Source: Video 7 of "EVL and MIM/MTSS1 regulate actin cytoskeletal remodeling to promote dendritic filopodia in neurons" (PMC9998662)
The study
The authors film dendritic filopodia, thin actin-rich protrusions on the dendrites of cultured mouse cortical neurons, and ask what two proteins do in them: EVL, an actin elongation factor of the Ena/VASP family, and MIM (MTSS1), an I-BAR protein that binds and bends the plasma membrane.

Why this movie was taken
It compares live wild-type neurons at day 11 in vitro, made to express mEmerald alone (control), mEmerald-EVL, MIM-iRFP670, or both. All express mRuby2-LifeAct, which labels F-actin. Rows 1-4, left: a dendrite segment in brightfield (grey) overlaid with LifeAct (pink to white with rising intensity). Rows 1-3, right: intensity of mEmerald, EVL or MIM in rainbow colours (red highest, purple lowest), with the LifeAct border outlined. Row 4, right: merge of EVL (cyan) and MIM (red). Bottom row: the same EVL + MIM segment, showing EVL (left) and MIM (right) intensity. TIRF imaging, one frame every 5 s for 5 min; clock in seconds. Scale bar 10 µm.

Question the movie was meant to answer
How do the shape and movement of dendritic filopodia compare among the four conditions, and where are EVL and MIM located over time?

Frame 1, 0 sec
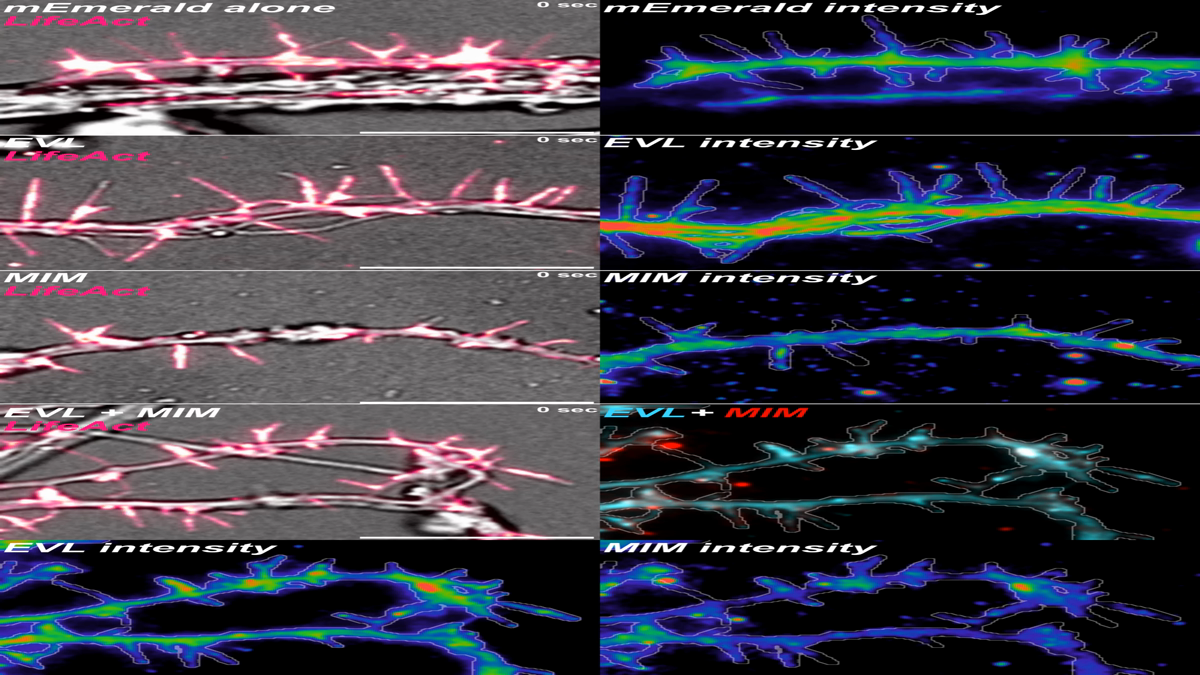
These young cortical dendrites are studded with filopodia, the exploratory protrusions from which many spines are thought to arise. Each holds a core of actin filaments that lengthens by adding subunits, mostly near the tip, while rearward flow and disassembly shorten it; the balance decides whether the protrusion extends or withdraws. From other work, EVL and its relatives bind barbed ends, speed elongation and hold off capping, whereas MIM's I-BAR domain binds phosphoinositide-rich membrane and bends it outward, which may help start a protrusion. Raising each protein alone or together tests whether filament growth and membrane bending work separately, cooperate or restrain each other.

At the start, all four dendrites already bear LifeAct-rich filopodia. The control has a mixed set, with dense actin patches at some bases. The EVL dendrite carries many long, straight filopodia; the MIM dendrite has fewer, mostly short ones, and the co-expressing dendrites bear many, several short and broad-based. Free mEmerald is strongest in the shaft, as expected from its volume, so EVL's bright shaft alone doesn't show specific recruitment. MIM is concentrated inside one stubby protrusion but barely detectable in a thin neighbour. With both expressed, EVL and MIM overlap at some protrusion bases and branch regions. Motility cannot yet be judged.

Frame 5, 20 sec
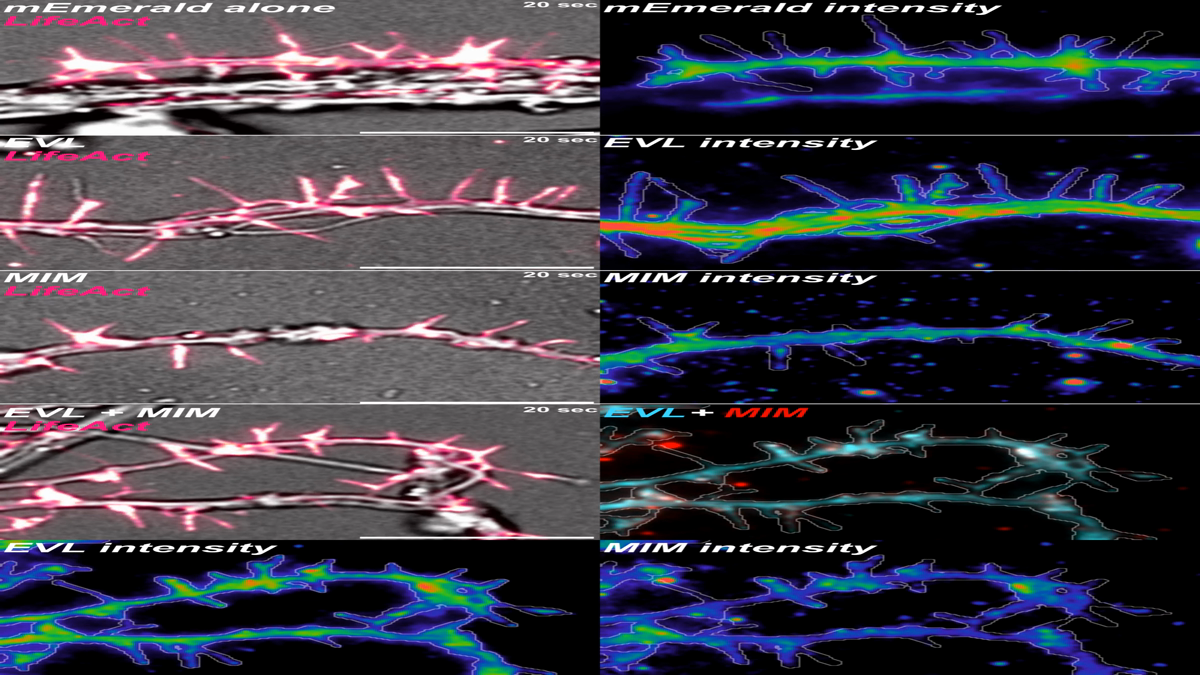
The filopodia are already showing that filament growth, bending and membrane position can come apart within seconds. On the EVL dendrite, one long filopodium keeps its angle until about 15 s. By 20 s its outer part has kinked over toward its neighbour while its base stays anchored and LifeAct-bright. The distal portion is LifeAct-poor, so its thin actin bundle probably buckled or lost stiffness; contact with the neighbour would be another cause.

In the co-expressing neuron, the longest filopodium's tip stays extended and even shifts slightly outward, but LifeAct now stops short of it. Filaments may be disassembling or flowing back faster than the tip adds subunits, although a tip lifting out of the TIRF field would look similar.

The MIM dendrite changes least: its stubby protrusion keeps its shape and LifeAct even as MIM inside it dims, so a steady high level of MIM isn't needed to hold it over these seconds. Control filopodia mostly persist with small shifts, and EVL and MIM still overlap at bases and branches.

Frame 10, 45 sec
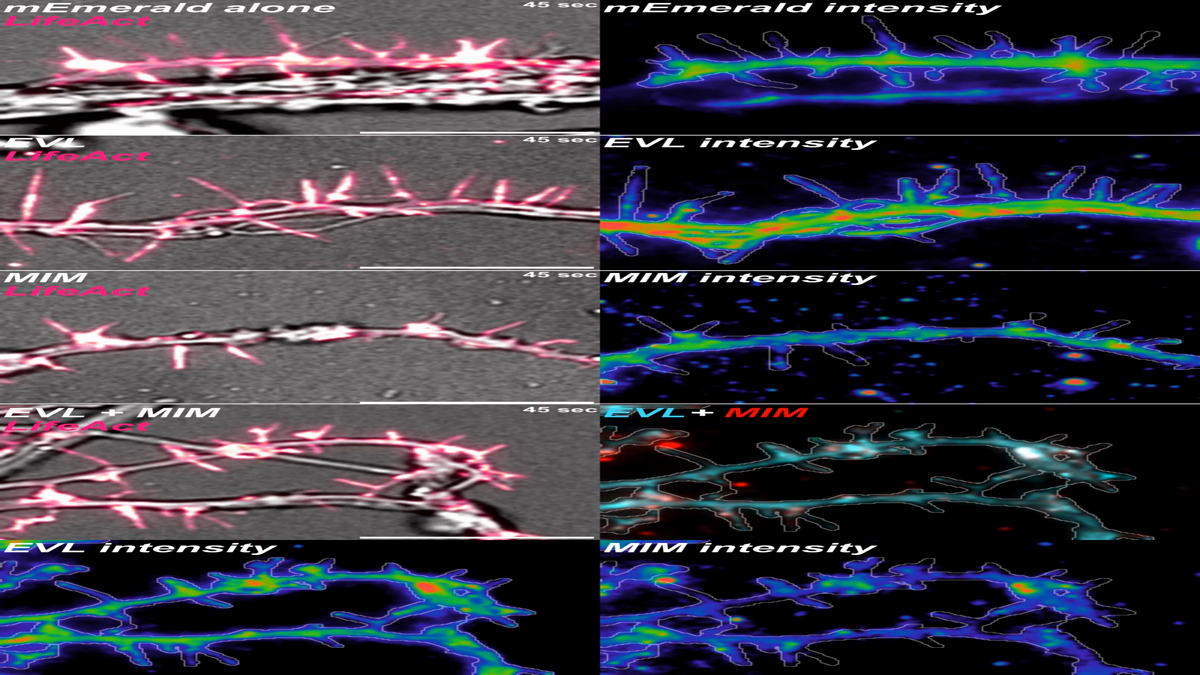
The longest filopodium of the co-expressing neuron is now withdrawing, losing roughly 2-3 µm between 20 and 45 s. It shortens, nearly pauses from 30 to 40 s, then drops back quickly. Because its LifeAct-poor end went first and the brightfield tip retreats too, loss of filament support now explains the earlier gap better than a tip lifting out of the TIRF field. EVL stays detectable in the tip during the pause, even when the neck behind it is too faint to outline, so EVL at the tip doesn't guarantee net growth; capping, severing or rearward flow may be outpacing it. EVL and MIM both brighten at the nearby branch region, by recruitment or simply by greater local thickness.

On the EVL dendrite, the kinked filopodium swings away from its neighbour and stays pointed away, so any contact was not a lasting attachment. Its base remains anchored, as expected of a weakly supported distal shaft.

The MIM stub keeps its LifeAct-rich form while MIM fluctuates, and control filopodia change little.

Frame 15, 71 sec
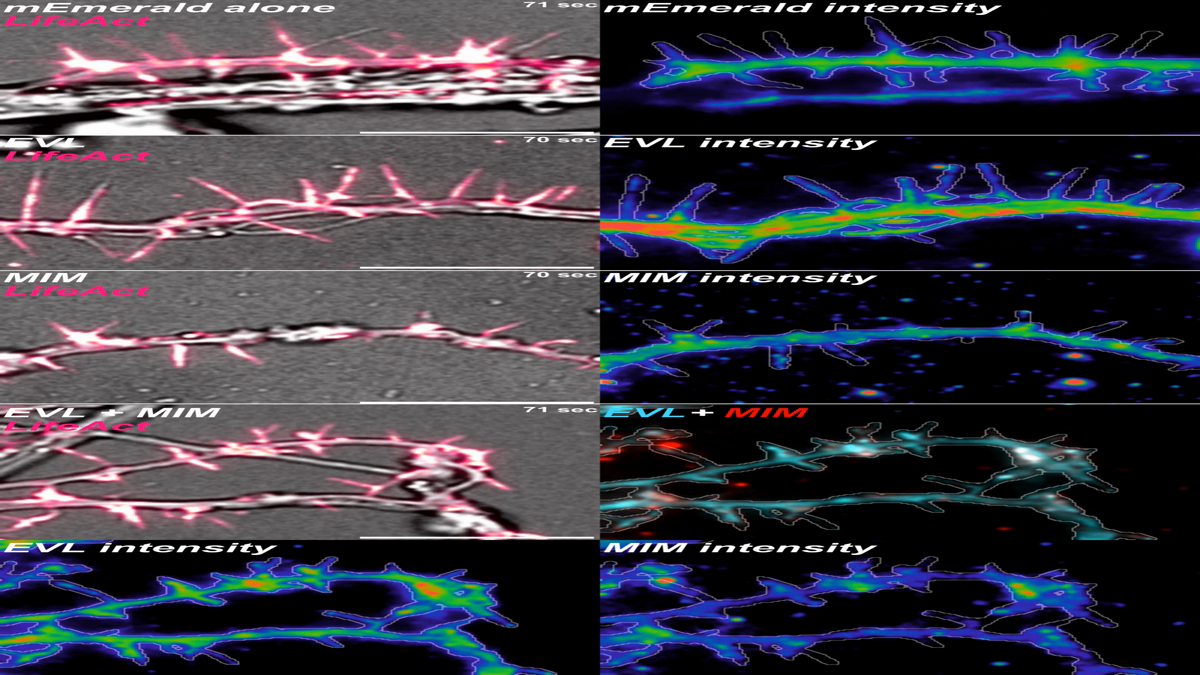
Filopodia change their actin support and direction here, and one long one is finally lost. On the EVL dendrite, the kinked filopodium straightens by about 55 s and LifeAct fills more of its outer part by 71 s. The buckling was therefore reversible, consistent with regained bundle stiffness, through new filaments or cross-linking. EVL may help supply them, but its signal there stays modest.

On the MIM dendrite, a thin protrusion that leaned along the dendrite has swung upright over a broad LifeAct patch. Its shaft is almost LifeAct-free at 55 s, yet the membrane tube still stands, and LifeAct and MIM both occupy its tip from 60 s. It is one lasting protrusion whose membrane outlived a gap in its actin signal. MIM may cling to the curved tip or simply fill the membrane.

In the co-expressing neuron, the longest filopodium finishes withdrawing: a short spike with EVL at its tip lingers from 55 to 65 s and is gone by 71 s, and the filopodium above it shortens by about 1 µm. EVL at a tip thus doesn't prevent complete retraction. EVL and MIM remain overlapped in the branch region. On the control dendrite, a thin LifeAct-poor tube lengthens from the central protrusion, so weakly filled tubes need neither protein in excess.

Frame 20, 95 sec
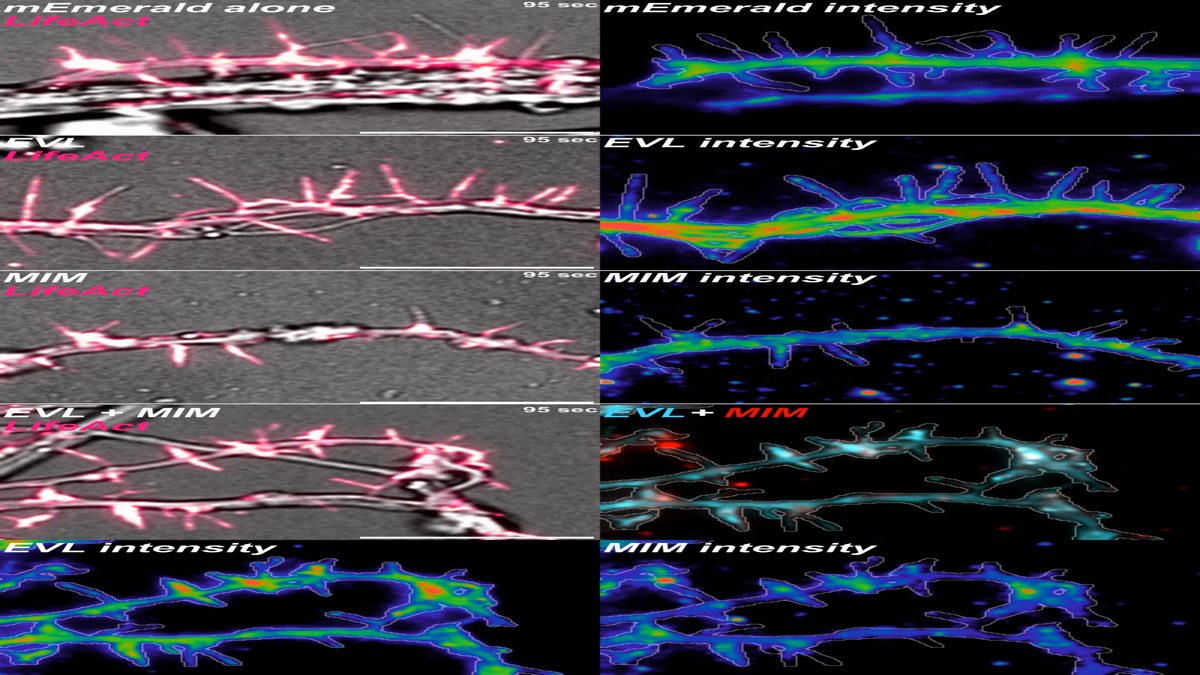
Actin support is being redistributed within filopodia that mostly stay in place. On the EVL dendrite, the filopodium that had straightened bends again by about 85 s, leaning away from its neighbour. Its basal half stays LifeAct-rich while the outer shaft is again LifeAct-poor, so the regained stiffness was temporary. EVL overexpression clearly doesn't guarantee a stable bundle right to the tip.

In the co-expressing neuron, a tapered protrusion on the lower dendrite thickens and brightens in LifeAct, with EVL and MIM both rising inside it. That fits joint recruitment during actin assembly, but added volume could do the same. At the branch region, though, MIM falls while EVL stays high, so thickness alone cannot explain their changing ratio there.

The upright protrusion on the MIM dendrite lengthens by roughly half a micron while the actin patch beneath it shrinks, perhaps feeding it filaments. On the control dendrite, the LifeAct-poor tube swings down and its end meets the tip of a neighbouring forked filopodium by about 80-90 s, after which that arm gains LifeAct. Filopodium-to-filopodium contacts are common in young cultured hippocampal neurons (PMC3788765), though overlap in projection would look the same. Such sweeping is thus part of ordinary exploration.

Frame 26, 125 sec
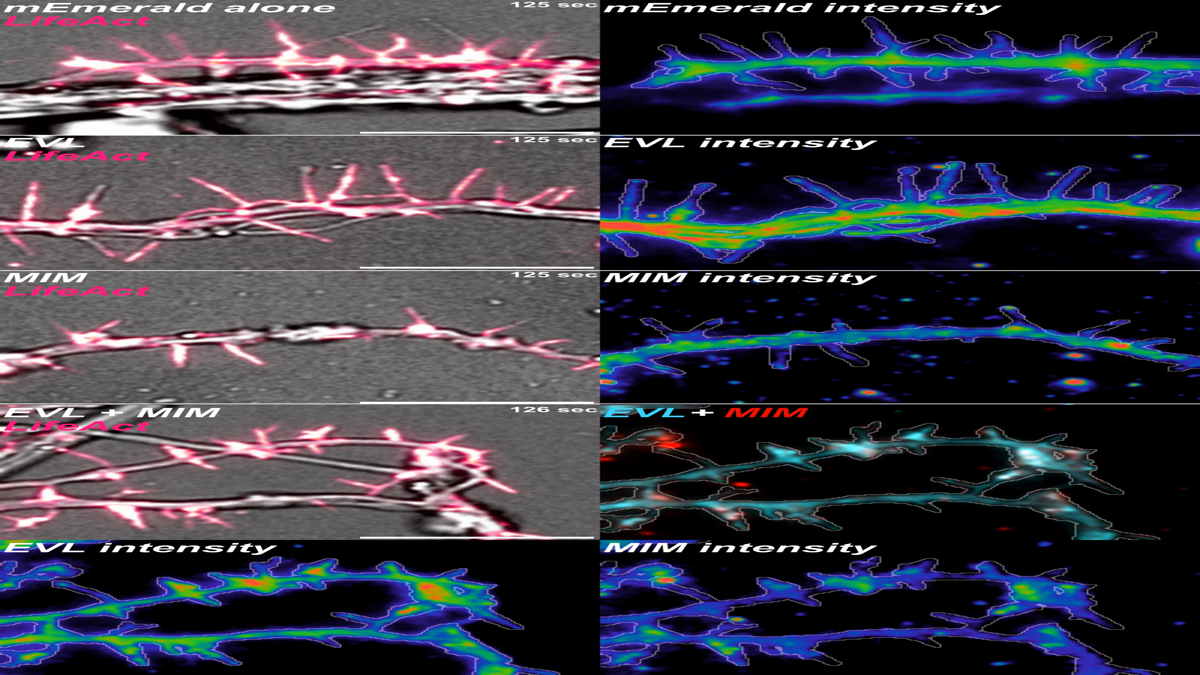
Membrane shape, actin and MIM are changing out of step in single protrusions. In the co-expressing neuron, the tapered protrusion on the lower dendrite keeps its broad, LifeAct-rich base to 125 s while MIM climbs within it and gains on EVL. Added volume should lift both, so it explains this poorly; MIM is probably being held at the protrusion's membrane. Beside it, a cluster of thinner filopodia, poorer in MIM, begins to splay and bend at its base.

On the MIM dendrite, the lengthened protrusion tips over to the opposite side by about 100 s and stays there, straight, with MIM at its end. LifeAct fills its shaft by 115-120 s as the patch beneath it builds up again. The patch thus behaves as a renewable base rather than a store simply used up.

The kinked EVL filopodium swings back upright, though its end remains LifeAct-poor: it can recover its posture without filling with actin. Nearby, a central EVL filopodium lengthens by about 1 µm, its LifeAct thinning and its new end visible mainly as membrane. In the control, the thin tube lets go of the forked filopodium by 120 s and points outward again, so their meeting was transient.

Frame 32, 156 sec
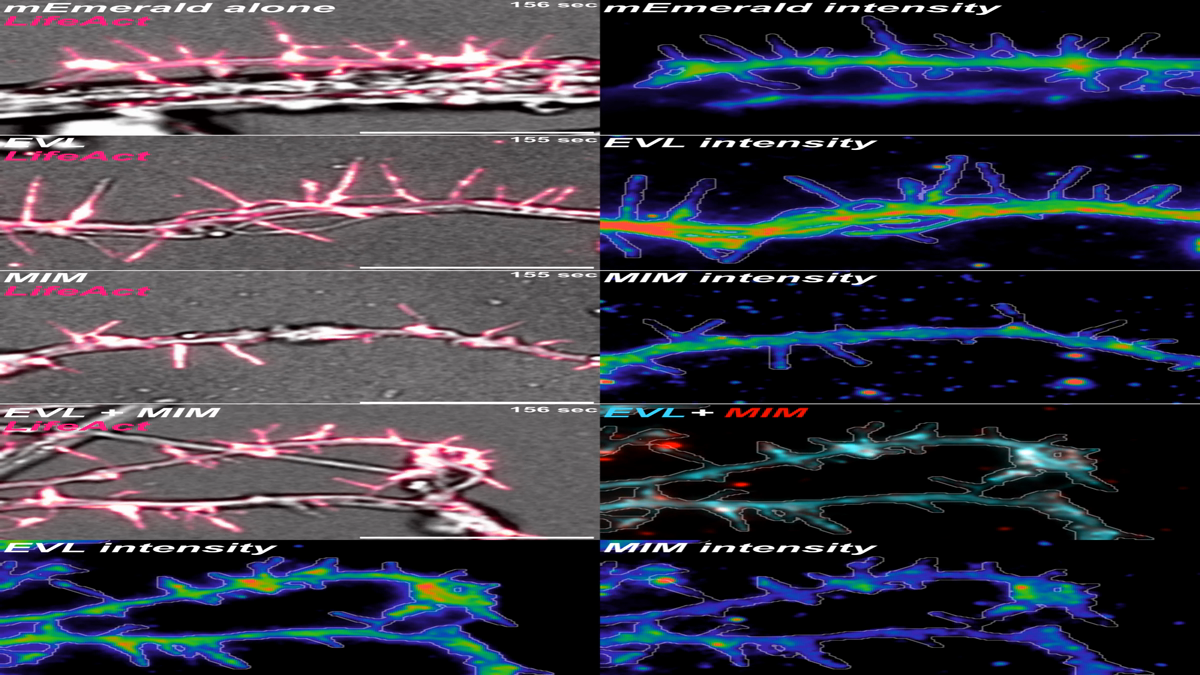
Actin and MIM are leaving protrusion shafts here, and one weakened shaft collapses. On the EVL dendrite, a central filopodium has stretched out with a LifeAct-poor end by 130 s. That end folds over toward its taller neighbour at 135-140 s, doubles back, and by 155 s only a stump about 1.5 µm shorter remains, brightening again in LifeAct. The taller neighbour keeps a fuller bundle and goes on lengthening, so outcome tracks how far the filaments reach rather than EVL overexpression alone.

In the co-expressing neuron, the tapered protrusion on the lower dendrite narrows, and its shaft loses both MIM and EVL by about 145 s while a patch rich in both stays at its base. MIM retention was therefore brief; lipids may have changed, or the proteins moved back or lost volume. On the upper dendrite, broad actin-rich bases slim down, losing LifeAct and EVL together, as expected if local filament networks disassemble. At the branch region, MIM rises modestly where EVL stayed high, so their overlap there is recurrent.

On the MIM dendrite, the patch under the leaning protrusion shrinks again while the protrusion stays. In the control, the thin tube swings back to the forked filopodium from about 135 s, and faint LifeAct now runs along the link, while a neighbouring basal patch loses LifeAct.

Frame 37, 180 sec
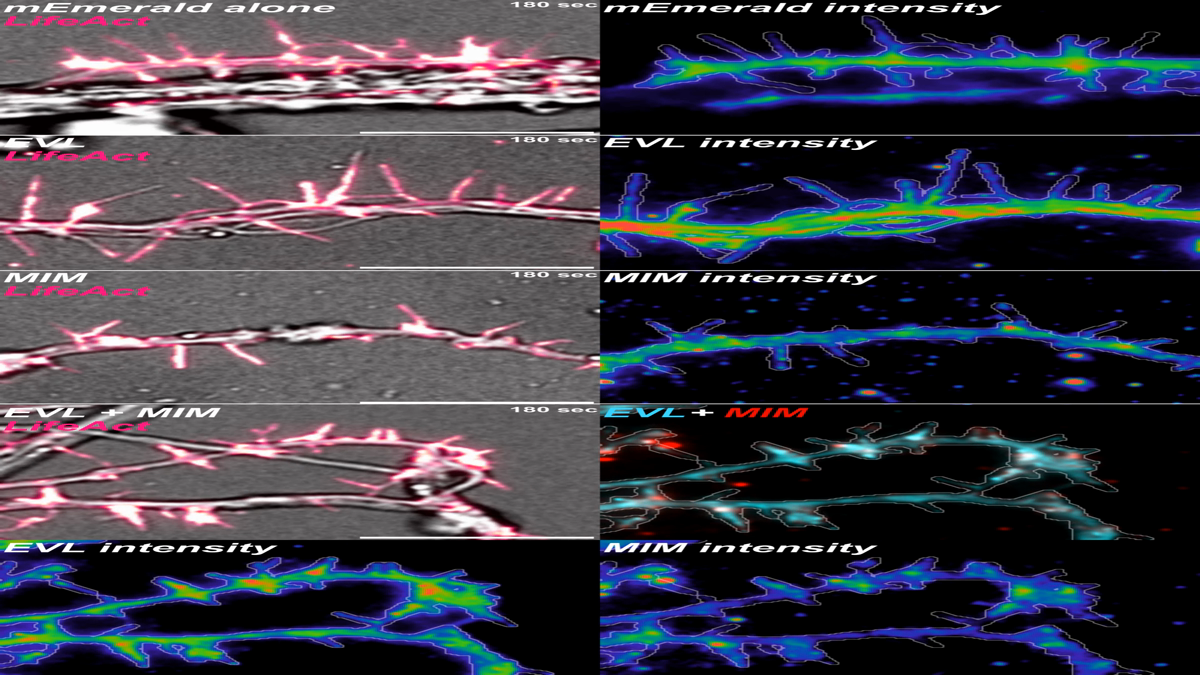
Actin is building up at protrusion bases while one long shaft loses it. On the EVL dendrite, the repeatedly kinking filopodium loses most LifeAct from its outer part by about 165-170 s, then leans steadily farther over at a nearly unchanged length of about 5.5 µm, leaving a thin tube still visible in brightfield above a LifeAct-bright wedge. Loss of the distal bundle before most of the tilt supports weakened stiffness as the cause; severing or rearward flow could have removed the filaments, though lifting from the TIRF field may add to the dimming.

In the co-expressing neuron, the cluster of thin filopodia beside the tapered protrusion merges into a broad, LifeAct-rich fan as EVL rises with little MIM. The tapered protrusion itself thickens with both proteins by 165-170 s and puts out a fine LifeAct-poor side tube. On the upper dendrite, a slimmed base regains LifeAct and EVL, so its earlier loss was reversible, and a blunt protrusion divides into two parallel spikes.

On the MIM dendrite, the patch under the leaning protrusion rebuilds as MIM concentrates at its base. A control basal patch also brightens, in LifeAct and free mEmerald together, so such rebuilding needs neither protein in excess and added volume comes with it.

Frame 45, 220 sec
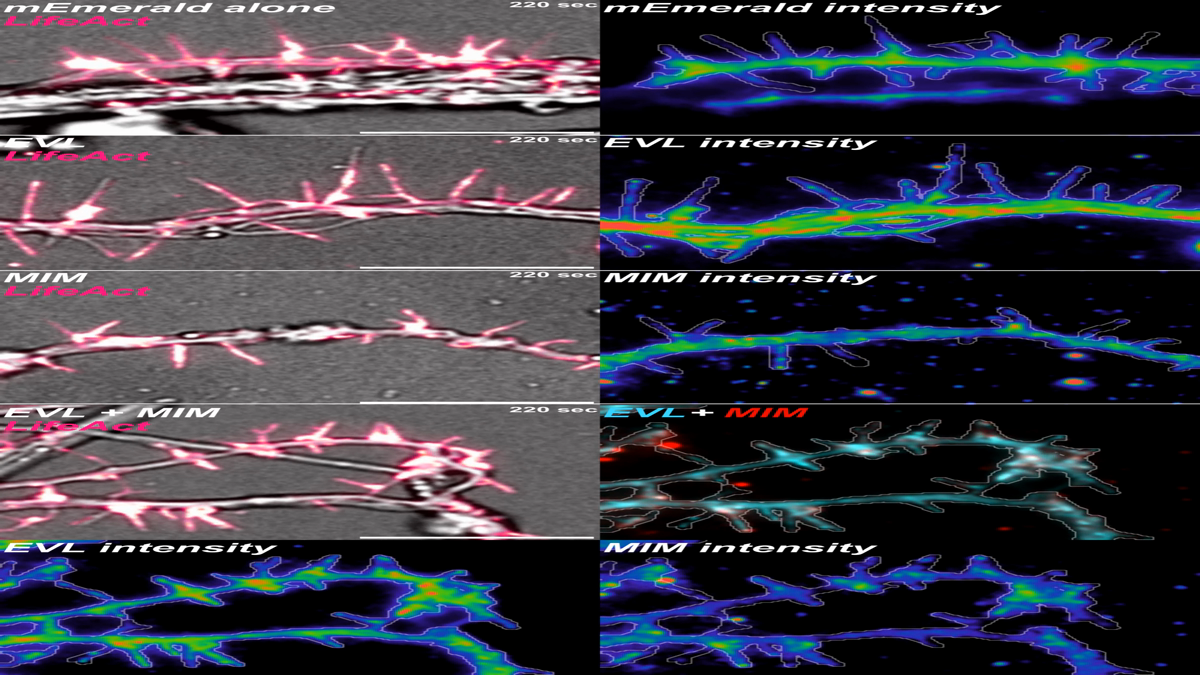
Filopodial actin is being reorganised at the base while shafts stay thinly supported. On the EVL dendrite, the leaning filopodium stays tilted until about 200 s, then stands upright by 210 s with little change in length, while its tube is still LifeAct-poor; faint LifeAct returns along it only by 220 s. Refilling therefore follows the recovery rather than causing it. Forces from the LifeAct-rich wedge at its base probably reorient it; elsewhere, twist generated in the actin core can sweep and buckle filopodia (PMC8960877). A tall central filopodium also stands upright while losing LifeAct toward its tip, yet EVL remains detectable there, so EVL's presence doesn't ensure a full distal bundle.

In the co-expressing neuron, the fan on the lower dendrite splits into thin spikes with little MIM, while the MIM-rich tapered protrusion next to it stays whole and only its side tube sweeps and fills with LifeAct. Strong MIM enrichment is thus not needed for splitting; sorting of branched actin into bundles is a likely cause. At the branch region, EVL eases after about 195 s.

On the MIM dendrite, the leaning protrusion shortens as a second spike splits from its base by about 210 s, and the old stub has regained MIM without growing. Control basal patches shrink and grow in turn, showing ordinary turnover.

